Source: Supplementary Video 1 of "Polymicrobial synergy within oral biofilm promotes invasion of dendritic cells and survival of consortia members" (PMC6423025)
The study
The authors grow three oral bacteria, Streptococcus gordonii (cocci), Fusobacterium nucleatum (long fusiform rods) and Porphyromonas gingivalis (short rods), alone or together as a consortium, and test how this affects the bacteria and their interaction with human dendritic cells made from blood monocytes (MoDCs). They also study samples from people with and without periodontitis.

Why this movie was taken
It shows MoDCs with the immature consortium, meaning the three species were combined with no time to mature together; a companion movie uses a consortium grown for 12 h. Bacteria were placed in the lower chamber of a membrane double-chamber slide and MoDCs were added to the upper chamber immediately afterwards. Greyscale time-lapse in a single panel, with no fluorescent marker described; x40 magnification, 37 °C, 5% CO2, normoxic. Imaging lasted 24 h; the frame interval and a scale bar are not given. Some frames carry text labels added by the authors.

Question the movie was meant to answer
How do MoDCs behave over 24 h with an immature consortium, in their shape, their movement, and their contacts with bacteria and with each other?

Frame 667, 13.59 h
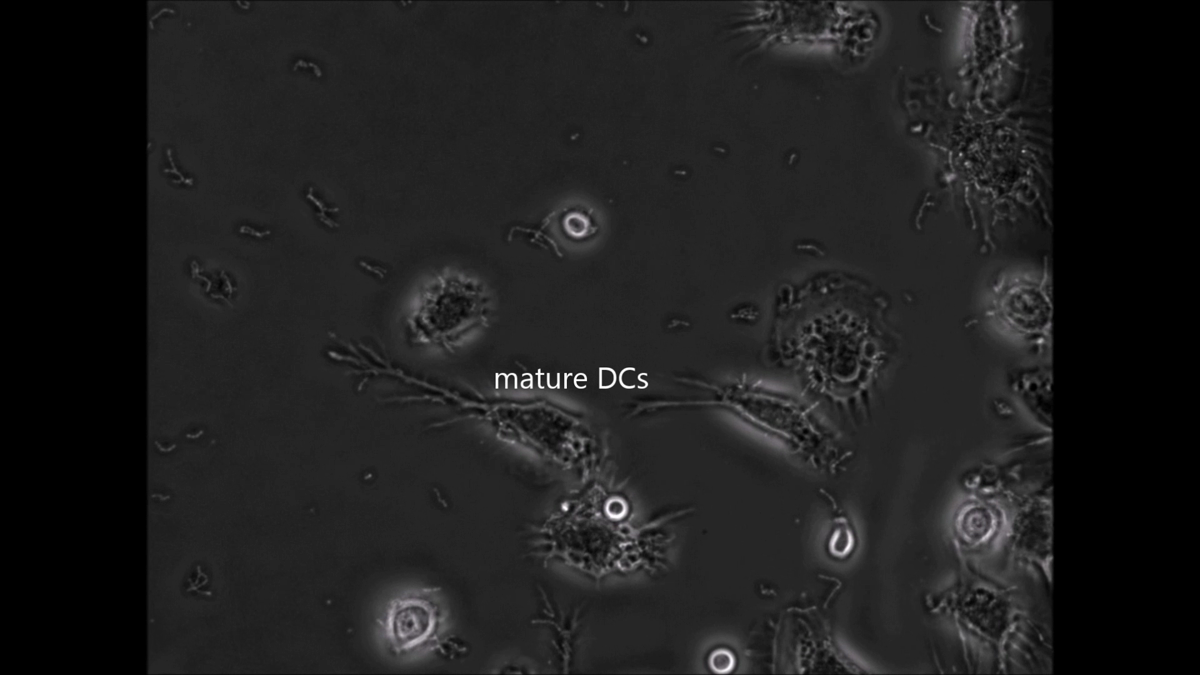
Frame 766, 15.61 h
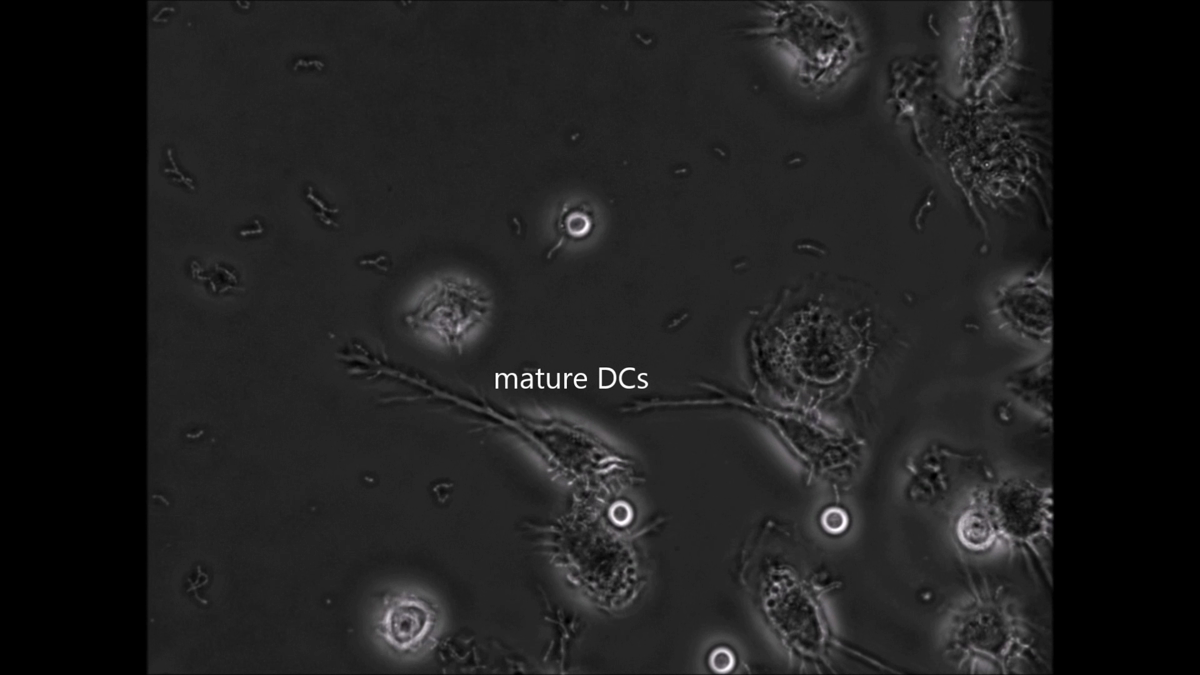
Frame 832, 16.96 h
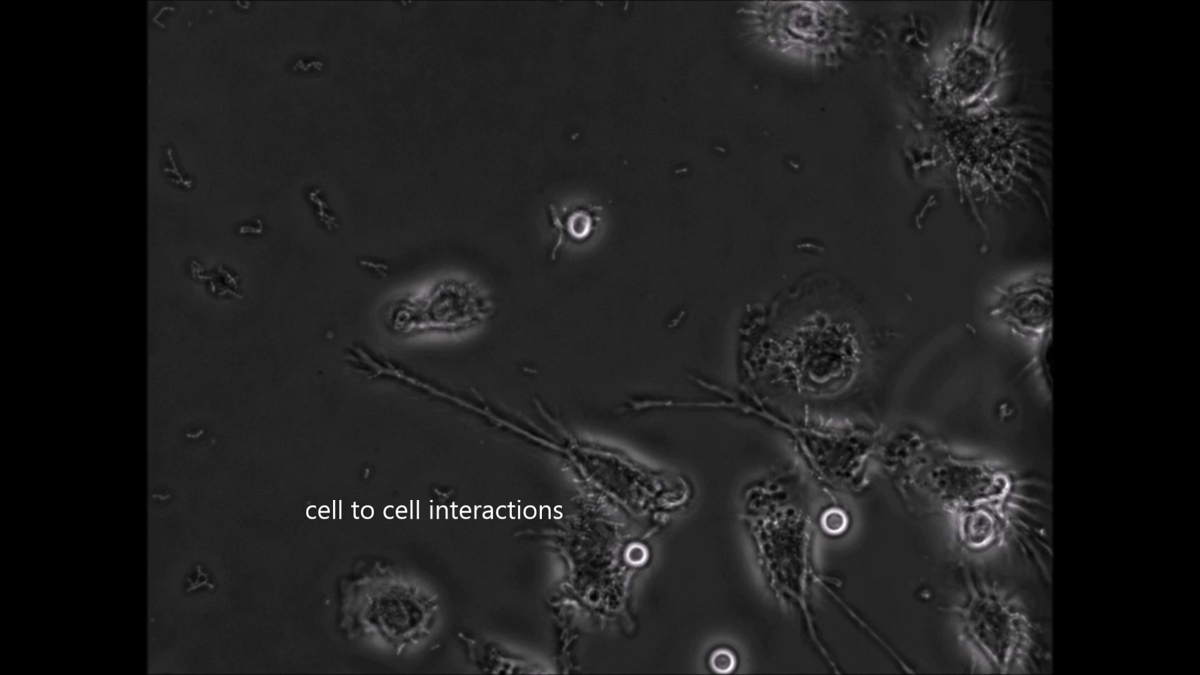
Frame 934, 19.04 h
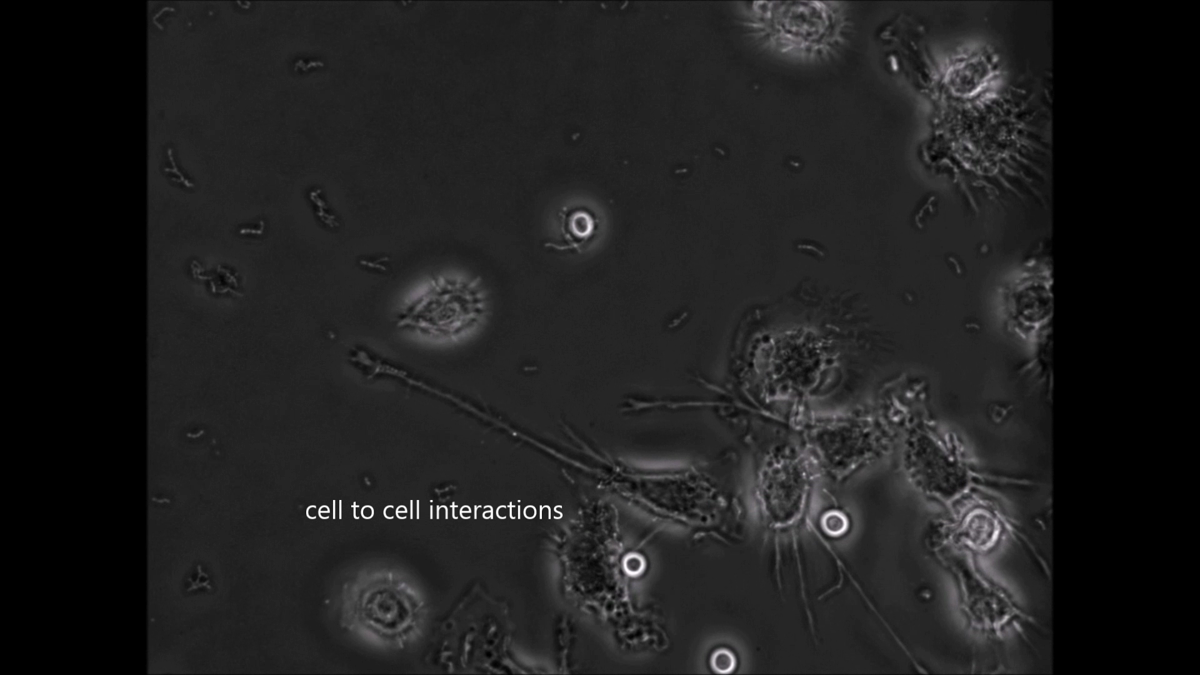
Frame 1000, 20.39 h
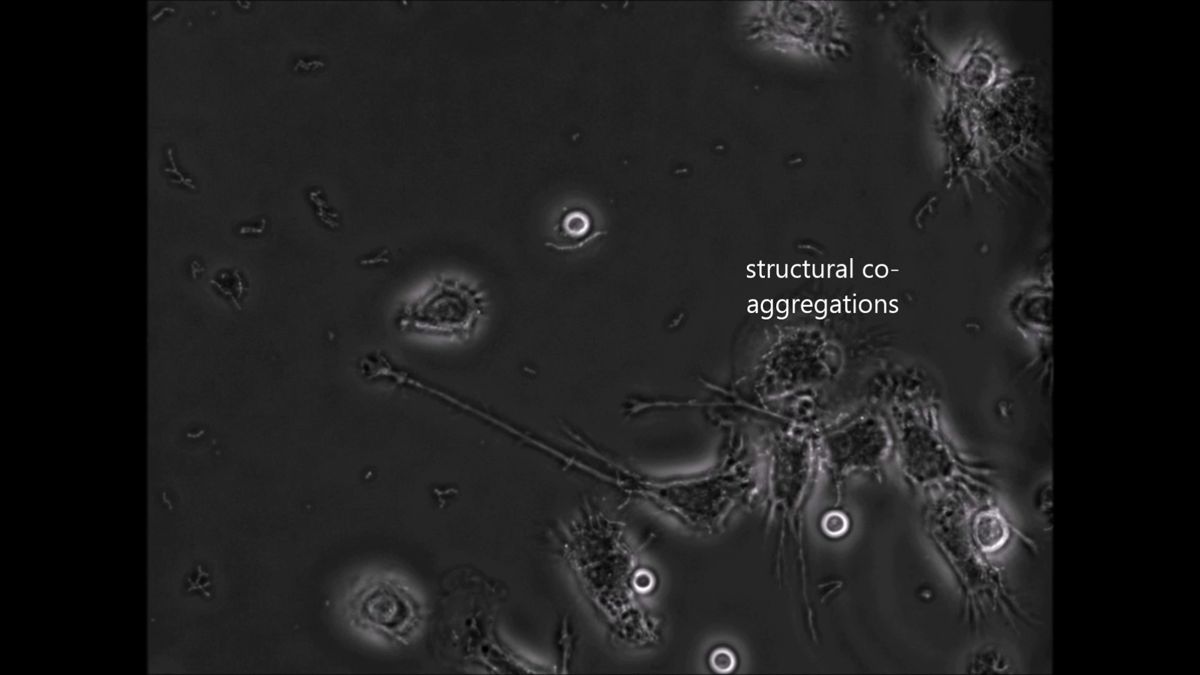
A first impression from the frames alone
The cluster assembles on the two cells that had just appeared to capture bacterial clumps. Clumps stop being separate at the margin of the elongated MoDC (about 13.4 h) and the vesicle-rich MoDC (about 14.3 h). Over the next few hours, cells from three directions reach this pair, while contacts elsewhere loosen. The order and place would fit a local recruiting signal from cells that had sampled bacteria, similar to the swarming described for some other leukocytes. Uptake, the signal and causation are all inferred. The cell from below was already entering at about 12.6 h, before either apparent capture, which weakens the idea.

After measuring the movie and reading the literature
Immune cells cluster; recruitment by capture not shown
Three immune cells join two that had just touched bacterial clumps, but of the three one had been heading that way for hours, one was already coming into view and only one started at about the right time, so this single film cannot show that capturing bacteria called the others in.

The decisive tests, bacteria-free wells, many fields, labelled bacteria and receptor blockade, cannot be run on this film. It is one field with three arriving cells, so a recruiting signal can be neither shown nor excluded.

What is seen: a bacterial clump merges with the front of an elongated dendritic cell at 13.3-13.4 h, and another with a vesicle-rich neighbour at 14.3 h. Three cells then join them. Drift is about 3 px or less. Rods stay visible on the elongated cell afterwards, so this is contact; ingestion is untested.

Timing speaks against a trigger for two of three arrivals. The comb-bearing cell had pointed at the elongated cell since the start and veered partly away just after the contact. The cell from below was at the frame edge at 11.4-11.8 h. The third, from the right, does emerge at 13.5-14.7 h, which fits recruitment.

Capture is not confined to the supposed hubs. Of six contacts I identified, four were in other cells: two in the comb-bearing cell by 4.9 h and two in the cell from below at 13.3-14.5 h. After the comb-bearing cell's early capture, none of five neighbours moved more than 10 px towards it. That comparison is weak, being one event before the cells had matured.

Direction is mixed. Each arrival moved 128-164 px towards the elongated cell, but only five of eleven other cells moved over 30 px that way. Random headings, with the edge cells moving inward, reproduce the triple approach in 10% of simulations, or 35% if the comb-bearing cell keeps its heading; the hub was chosen after the outcome. Against my reading, that cell speeds up to about 38 px/h at 17-19 h, and its end point is missed by 70-124 px when extrapolated. The elongated cell's is predicted to 14 px.

In the mature-consortium movie I saw no multi-cell assembly, but its dense bacteria make captures impossible to time.

The source paper already reports early capture and late cell-to-cell conjugates in this film; Figs 2-4 and the supplement hold no motility data. CD18-dependent clustering of human dendritic cells is known.

Inference: persistent, bacteria-collecting cells met and stuck, about 70% likely. A general late attractant remains possible at about 18%, and a capture-triggered signal at about 7%. Beyond the paper, only the order and place of contacts in this one field is new.

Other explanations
1. A diffusible attractant from maturing MoDCs in general, not tied to these contacts; about 18%. For: C's late acceleration, L and S headings, S timing. Against: 6 of 11 other cells did not move over 30 px towards E. Not excluded.
2. A recruiting signal set off by these captures (first reader); about 7%. For: order, place, S emerging at 13.5-14.7 h (1 of 3). Against: C and L precede the contacts (2 of 3), C turned partly away just after, L was capturing at the same time, and 0 of 5 neighbours responded to C's early capture (weak: one event, less mature cells).
3. Contact or mechanical guidance along trailing processes and bridging rods; about 5%. For: long processes and a rod spanning the E-V gap. Against: C, L and S are not seen travelling along them.
4. Imaging artefact; under 1%. Drift about 3 px or less, continuous frames.

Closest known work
Nearest: PMC6423025 (source, opened in passages): same film; early capture and late conjugates. Left over: only the order and place of contacts in this one field, which does not establish recruitment.
PMC6783514 (opened in passages): stimulated human MoDCs form homotypic clusters, more on non-adherent dishes, reduced by blocking CD18. Same: MoDC clustering. Differs: no bacteria, scored after 3 days.
PMC8033042 (opened in passages): a CCL19 gradient straightens MoDC tracks while speed stays similar. Same: MoDC tracking. Differs: imposed gradient.
PMC8167169 (opened in passages): mouse BLT1-high DCs migrate towards LTB4. Differs: no capture-triggered clustering in the passages read.
PMC7372224, PMC9576560 (not opened; abstracts): neutrophil swarming through LTB4; an analogy only.

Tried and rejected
Texture-centroid tracks: kept only as a check (B 18, C 14 px rms from manual). Hub count by pairwise approach: confounded by the reference cell's own motion, replaced by own-motion projection. First simulation asking for any 3 cells approaching any hub: uninformative, P = 1.0, replaced by the C, L, S test. Mature movie as negative control: bacteria too dense to time captures. My first plain sentence said cells 'all over the field' had captured bacteria; narrowed to 6 contacts in 4 cells. Searches for DC or macrophage swarming after uptake gave nothing closer.

